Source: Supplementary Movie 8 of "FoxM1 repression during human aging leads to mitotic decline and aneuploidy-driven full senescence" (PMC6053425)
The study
The authors film division in human dermal fibroblasts from donors of different ages and from an 8-year-old with Hutchinson-Gilford progeria syndrome (HGPS), and alter the level of FoxM1, a transcription factor that drives G2/M cell cycle genes.

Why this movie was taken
It shows an HGPS fibroblast (label PROG) expressing FoxM1-dNdK, a truncated, constitutively active FoxM1 delivered by doxycycline-inducible lentivirus. Its counterpart is a movie of an HGPS fibroblast without FoxM1-dNdK. H2B-GFP (green) marks chromatin; α-tubulin-mCherry (red) marks microtubules. Single panel; spinning-disk confocal, 60x objective, each frame a maximum-intensity projection of a z-stack covering the cell. One frame every 90 s, clock in min:s. The first clock reads 00:0-270, apparently 270 s before time zero; the last reads 39:00. The event defining zero is not stated for this movie. Some frames are repeated in the file. No scale bar is visible in the frames supplied.

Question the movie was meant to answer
How does an HGPS fibroblast expressing FoxM1-dNdK go through division, in timing, chromosome behaviour and spindle position?

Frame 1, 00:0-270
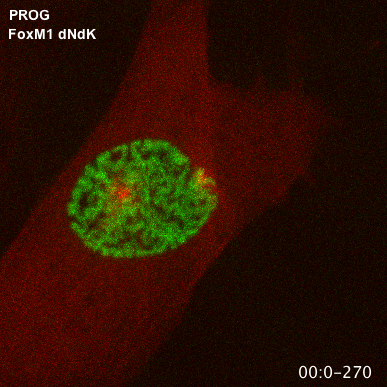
This skin fibroblast is in prophase, preparing to build a spindle. H2B-GFP shows chromatin condensed into threads inside a nucleus with a smooth, sharp boundary, and the nuclear envelope still works as a barrier: α-tubulin-mCherry over the nucleus is only about half as bright as in the cytoplasm, even though the projection adds cytoplasm above and below. Tubulin is concentrated at two well-separated foci, almost certainly the duplicated centrosomes: one lies over or under the nucleus and sends microtubules radiating across it, the other sits in a notch at its edge. Elsewhere tubulin is mostly diffuse, suggesting that much of the interphase microtubule array has disassembled, although the cell remains spread and elongated. The notch may come from microtubules and dynein pressing on the envelope, or from the lamina defect; one frame cannot separate these.

Normally, Cdk1–cyclin B drives condensation and envelope breakdown, microtubules then capture kinetochores, and the checkpoint delays anaphase until all are attached. FoxM1 supplies many of the gene products needed, including cyclin B1 and Plk1. HGPS cells make progerin, a permanently farnesylated lamin A that distorts the nuclear lamina, and FoxM1 is reported to fall with ageing. FoxM1-dNdK lacks N-terminal sequences that restrain and destabilise the protein, so it should keep this programme on. The movie tests how promptly and accurately such a cell aligns and separates its chromosomes, and whether its spindle stays well positioned.

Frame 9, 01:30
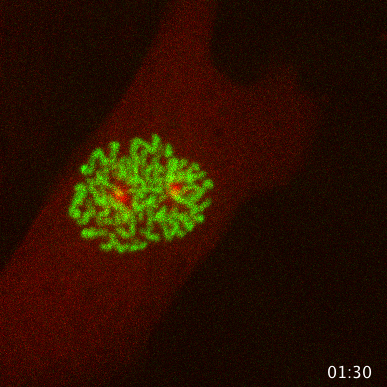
The fibroblast has lost its nuclear envelope and entered prometaphase, with microtubules now able to reach its chromosomes. Time zero is marked NEB, nuclear envelope breakdown, and tubulin confirms it: the nucleus still excludes tubulin 90 s earlier, but by 00:00 tubulin is at least as bright there as in the cytoplasm. The smooth boundary has given way to separate, bent chromosomes that are shorter and thicker by 01:30, as continued condensin-driven compaction would produce.

The centrosomes draw together, roughly halving their spacing by 00:00, mainly because the one in the notch moves inward. More than half of this approach comes before the barrier fails, so losing their anchorage to the envelope cannot have started it. In other human cells, forces needing microtubules and actin push separated centrosomes back toward the centre of the prophase nucleus (PMC7262599); that could act here. The notch deepened as its centrosome moved in, which favours microtubule forces on the envelope over a fixed lamina defect, though projection could mislead. By 01:30 the foci have parted again by about a third, perhaps through kinesin-5 sliding antiparallel microtubules. Tubulin is brighter at both foci, suggesting growing asters. Nearby chromosomes radiate outward from them, consistent with dynein drawing kinetochores poleward while chromokinesins push the arms away. No metaphase plate has formed, and the cell is still spread rather than rounded.

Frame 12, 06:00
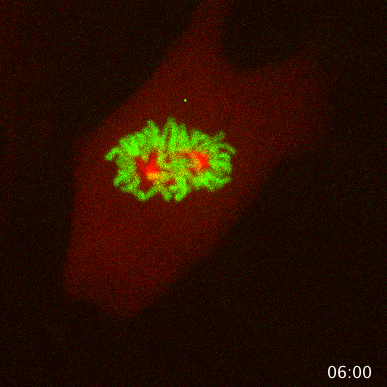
The fibroblast is now building a short prometaphase spindle and gathering its chromosomes around it. Tubulin has brightened and spread into broader, arm-like asters at both poles, and by 06:00 curved bundles begin to link them, as expected if microtubules are nucleating and being stabilised by kinetochore contacts. The chromosomes have drawn inward, their projected area falling by about a third, mostly across the pole-to-pole axis, with their arms pointing outward; this supports the earlier idea of poleward kinetochore pulling opposed by ejection of the arms. Actomyosin contracting on remnants of the nuclear envelope, which gathers chromosomes soon after breakdown in other human cells (PMC6634967), could also contribute. Chromosomes still surround and lie behind both poles, so congression is incomplete and no plate exists.

The poles move about a fifth farther apart by 03:00, then come back until by 06:00 they are slightly closer than at 01:30. Outward sliding by kinesin-5 is therefore not yet winning: inward forces may overcome it, or the spindle may be tilting in depth.

Mitotic rounding has begun. By 06:00 the long tail has retracted to a blunt end, probably through adhesion loss and cortical contraction. The spindle shifted away from that end, mainly after 04:30, while the opposite processes stayed nearly in place. Its axis remains oblique to the cell's length.

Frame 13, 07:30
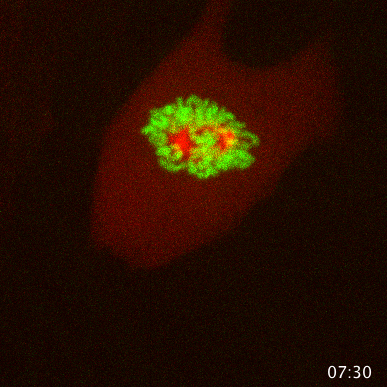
The fibroblast is still in prometaphase, and its rounding now outpaces chromosome alignment. The blunt end has pulled in again and the neighbouring flank has followed, while the opposite processes remain extended. This lopsided retraction suggests that adhesions are released first at the trailing end as cortical actomyosin contracts. The spindle moved the same way as that edge but less far, with little rotation, so it was probably carried along with the contracting cytoplasm; dynein pulling on astral microtubules from the cortex could also contribute.

The chromosomes form a tighter mass, mostly because outlying ones beyond the poles have been drawn in, as expected if more kinetochores are gaining microtubule attachments. The tubulin bundles that began to link the poles at 06:00 brighten into a nearly closed ring around a darker centre, perhaps bridging or kinetochore microtubules running around and through the chromosomes. Chromosomes still encircle both poles and no plate has formed. The poles stay about equally far apart, so the spindle has not elongated in this projection, although tilt could hide some of its length.

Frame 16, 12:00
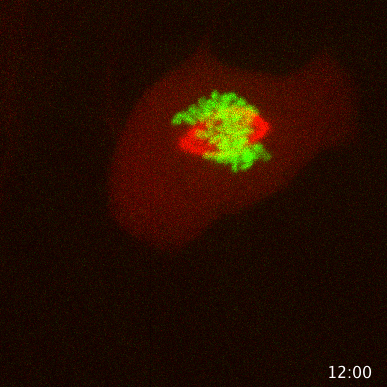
The fibroblast has now formed a clearly bipolar spindle, and its chromosomes are gathering between the poles. Pole separation in the projection grows by roughly half, mostly after 09:00, and both poles emerge from the chromosome mass. Kinesin-5 sliding of antiparallel microtubules and growth of kinetochore fibres probably drive this, so the outward push now wins, although a spindle levelling from a vertical tilt would also look longer. α-Tubulin now fans inward from each pole in thick, forked bundles, consistent with kinetochore fibres maturing.

Chromosomes form a broad, ragged band across the spindle, probably as CENP-E and end-on attachments carry them to the equator. Some still flank each pole, so congression is incomplete and the cell is in late prometaphase, with no anaphase.

Rounding continues: one of the two remaining processes shrinks to a short point by 12:00, while the other persists. The spindle shifts with the cell body, so this is no clear sign of active repositioning.

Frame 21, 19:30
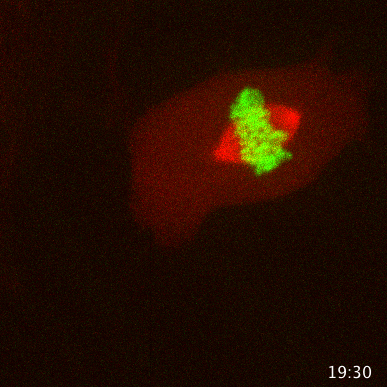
The fibroblast has completed most of its congression and now holds a metaphase-like plate. Chromosomes flanking the poles moved in by 13:30, and by 15:00 they formed a compact band across the spindle. Ragged edges that change afterward probably reflect arms and kinetochore oscillations, though a small misaligned chromosome could be hidden in projection. The sister masses have not separated: the checkpoint may still be restraining APC/C, or APC/C may be active but cohesin not yet cleaved.

The poles stay about equally far apart while tubulin fills solid half-spindles, suggesting that outward sliding and inward forces now balance on mature kinetochore fibres.

The spindle also turns modestly toward the cell's long axis, most visibly by 19:30, and travels farther than the retracting trailing edge. That gives better evidence for active positioning than before, probably by cortical dynein pulling astral microtubules, although cytoplasmic flow or tilt could contribute. Rounding remains incomplete: the short point is absorbed, but a lobe at the trailing end and the opposite process persist, probably anchored by remaining adhesions.

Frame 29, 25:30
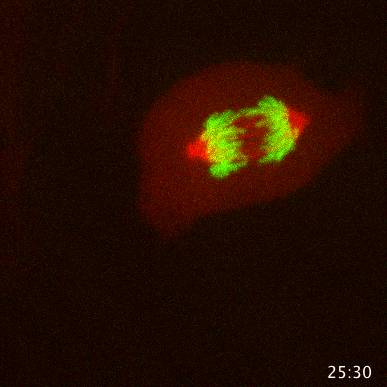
The fibroblast has entered anaphase, 24 minutes after envelope breakdown by the movie's own NEB and ANA marks. The plate first tightens to its narrowest at 22:30; by 24:00 it has widened and become streaked along the spindle, so the sisters let go between those frames, and by 25:30 two chromosome sets stand apart. APC/C has therefore presumably destroyed securin, freeing separase to cleave cohesin.

Anaphase A and B overlap. The chromosome sets close on their poles as the tubulin-rich half-spindles shorten, as expected from kinetochore-fibre depolymerisation, while the poles move apart by roughly a third. Most of that lengthening comes from the pole facing the trailing lobe, perhaps through cortical dynein pulling as well as midzone sliding. The spindle turns again, by about 10°, but away from the line between lobe and opposite process, undoing most of its earlier turn, so it is not simply aligning with cell length.

At one edge, an H2B strand still joins the sets: perhaps overlapping long trailing arms, a lagging chromosome or a true bridge. No furrow is visible yet.

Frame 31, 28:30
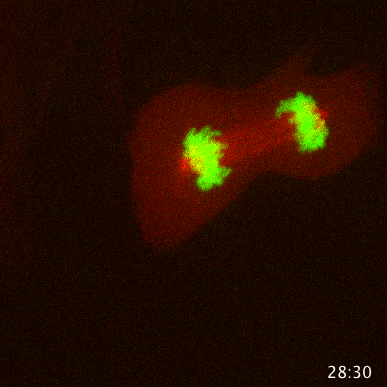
The fibroblast has passed through late anaphase and begun cytokinesis. By 28:30 its cortex is pinched on both flanks, roughly midway between the chromosome sets, as expected if a RhoA-driven actomyosin ring is contracting where the central spindle signals.

α-Tubulin has shifted from shrinking half-spindles to a dense, narrowing bundle between the sets, consistent with PRC1 and kinesin-4/6 proteins organising overlapping microtubules as Cdk1 activity falls. Both poles move outward, lengthening the spindle by roughly another third, faster before 27:00 than after. The chromosomes move closer to their poles, but most of the separation is now anaphase B.

The H2B strand parts by 27:00, leaving a hooked arm on one set and no visible chromatin between them. This favours long trailing arms over a persistent bridge, though projection cannot exclude a fine DNA thread.

The spindle also swings a few degrees back toward the line between lobe and opposite process, while the cell ends extend, perhaps as polar cortex relaxes and re-adheres.

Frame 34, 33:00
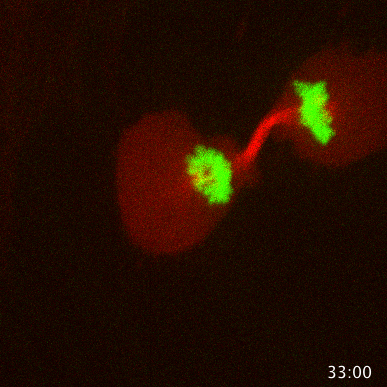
The fibroblast has completed most of its furrow ingression and is now two daughters joined by a thin intercellular bridge, in telophase. The neck narrows most between 30:00 and 31:30, pressing the central spindle into a bright, compact tubulin bundle, as expected when the actomyosin ring squeezes PRC1-bundled microtubules. Tubulin meanwhile fades at both poles.

The chromosome sets move about a tenth farther apart by 30:00, then almost stop, so anaphase B is probably ending. By 33:00 the bridge has bent into an S and the trailing-lobe daughter's chromosomes have moved toward it. The bundle may be buckling as the daughters shift and contract unevenly. Small bulges flanking the bridge's base in that daughter suggest cortical pressure.

Both sets become more compact: one forms a ring around its pole, a typical telophase shape, and the other draws in its hooked arm. No chromatin is visible in the bridge, further supporting long trailing arms. Envelope reassembly may have begun, but tubulin is not yet kept out of the chromatin as it was from the prophase nucleus; progerin is reported to delay this step in HGPS fibroblasts (PMC5029735). The bridge remains uncut.

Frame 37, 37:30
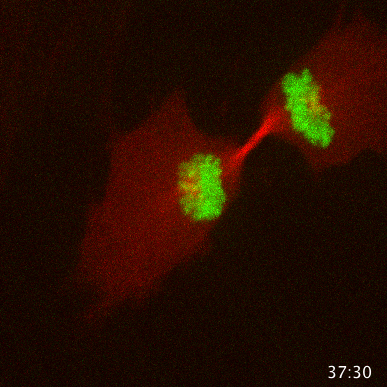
The two daughters are leaving mitosis: they re-spread, begin to loosen their chromatin and stay joined by an uncut bridge. The trailing-lobe daughter puts out small points by 34:30 and thin spikes by 36:00, then fills out away from the bridge into a broad, angular body by 37:30; its sister also becomes angular. Falling Cdk1 activity probably lets integrin adhesions and actin protrusions re-form, perhaps along retraction fibres left by rounding.

The bridge largely loses its S-bend by 34:30, before most of this spreading, then narrows in the middle as the chromosome sets move slightly apart. Early unbending may therefore reflect relaxing cortical forces, with traction adding tension later. A bulge at its base swells at 36:00 and is gone by 37:30, supporting transient cortical blebbing.

Both H2B masses enlarge and dim, suggesting early decondensation; bleaching could explain dimming but not growth. They keep a hollow facing the pole, and their lumpy outlines are still too immature to judge progerin-related nuclear shape.

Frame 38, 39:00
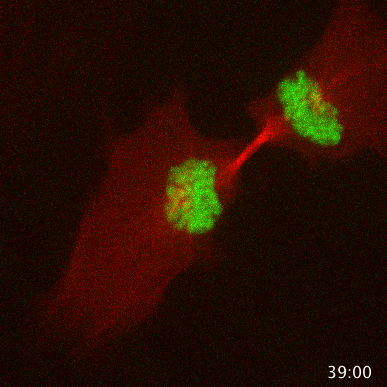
The daughters are continuing their exit from mitosis, and the bridge still joins them at the last frame. The trailing-lobe daughter spreads farther from the bridge, and its chromatin moves the same way, widening the gap between the H2B masses by about a tenth while the bridge stays straight and taut. With anaphase B apparently finished, traction from new adhesions probably drives this. Its sister pushes out a small lobe beside the bridge's base, either a bleb or an early protrusion.

Both H2B masses enlarge again, by about a quarter in the trailing-lobe daughter and less in its sister, supporting decondensation and probably nuclear import, although flattening of the daughters would also spread them. Interphase microtubules are regrowing: tubulin filaments radiate from the focus beside each chromatin mass and run through the cytoplasm. Over the sister's chromatin, tubulin is now slightly dimmer than around it, a hint that a new envelope is excluding it.

This progeria fibroblast went from envelope breakdown to anaphase in 24 minutes, formed a bipolar spindle and left no visible chromatin in the bridge or separate micronucleus. Whether FoxM1-dNdK improved this needs the counterpart and many cells; abscission and final nuclear shape remain unseen.

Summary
This progeria fibroblast dismantles its nucleus, divides its chromosomes with a microtubule spindle and rebuilds two spread daughters. In prophase, 270 s before envelope breakdown, its condensed chromatin lies beside two separated centrosomes and its nucleus excludes tubulin. The centrosomes halve their spacing by breakdown (00:00), part until 03:00, then draw close again to 07:30, with chromosomes around them. By 12:00 pole spacing has grown by roughly half, probably through kinesin-5 sliding or levelling of a tilted spindle, and kinetochore fibres have thickened. Chromosomes form a plate by 15:00, which is held until 22:30, presumably until the checkpoint is satisfied and APC/C frees separase.

Anaphase is marked at 24:00, and the sets are apart by 25:30 as kinetochore fibres shorten and the poles separate. The furrow appears by 28:30 and has squeezed the central spindle into a thin bridge by 31:30. Meanwhile, the cell rounds only partly, retracting from its trailing end first. From 34:30 the daughters re-spread, their chromatin expands and microtubules regrow, but the bridge is uncut at 39:00.

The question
The movie answers the descriptive question partly. Timing is clear for this cell: the NEB and ANA marks give 24 minutes, within about one 90 s interval. Chromosome behaviour is fairly clear: they congress into a plate (15:00 to 22:30) and separate into two sets, and the H2B strand at 25:30 parts by 27:00. No chromatin is visible in the bridge or as a micronucleus at 33:00 to 39:00, though projection could hide small errors and counts are impossible.

Spindle position is less certain. The spindle turns to within a few degrees of the cell's long axis by 19:30 and turns about 10° back by 25:30. Its plate is seen edge-on with both poles in view, so it probably lies near the plane of the substrate, but depth tilt is hidden. The counterpart without FoxM1-dNdK is marked at 37:30 from NEB to anaphase and holds its chromosomes face-on, as if its spindle stood upright; a neonatal fibroblast takes 21:00. This cell is therefore close to the neonatal one, but single cells cannot show that FoxM1-dNdK made the difference.

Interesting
The centrosomes approach before breakdown, part, approach again and separate for good only after 07:30. Inward forces may hold outward sliding in check, which could affect attachment errors. I am fairly sure of the projected movement, unsure of the cause. The neonatal cell's asters also stay close together until about 10:30, so late opening need not come from progeria. Tracking centrosomes in 3D, with graded kinesin-5 inhibition, would test this.

A centrosome sits in a nuclear notch that deepens in prophase, and tubulin lies in the pole-facing hollow of each daughter's chromatin at 39:00. Poles may mould nuclei, perhaps more easily with a progerin-altered lamina. The hollows are clear; a progerin link is a guess. A lamin or emerin reporter, longer filming and progerin knockdown would test it.

The trailing-lobe daughter re-spreads back along roughly the direction its mother's tail occupied. Retraction fibres or matrix left there may guide it. The direction is clear, the mechanism only plausible. A membrane or integrin marker, and laser cutting of the fibres, would test this.

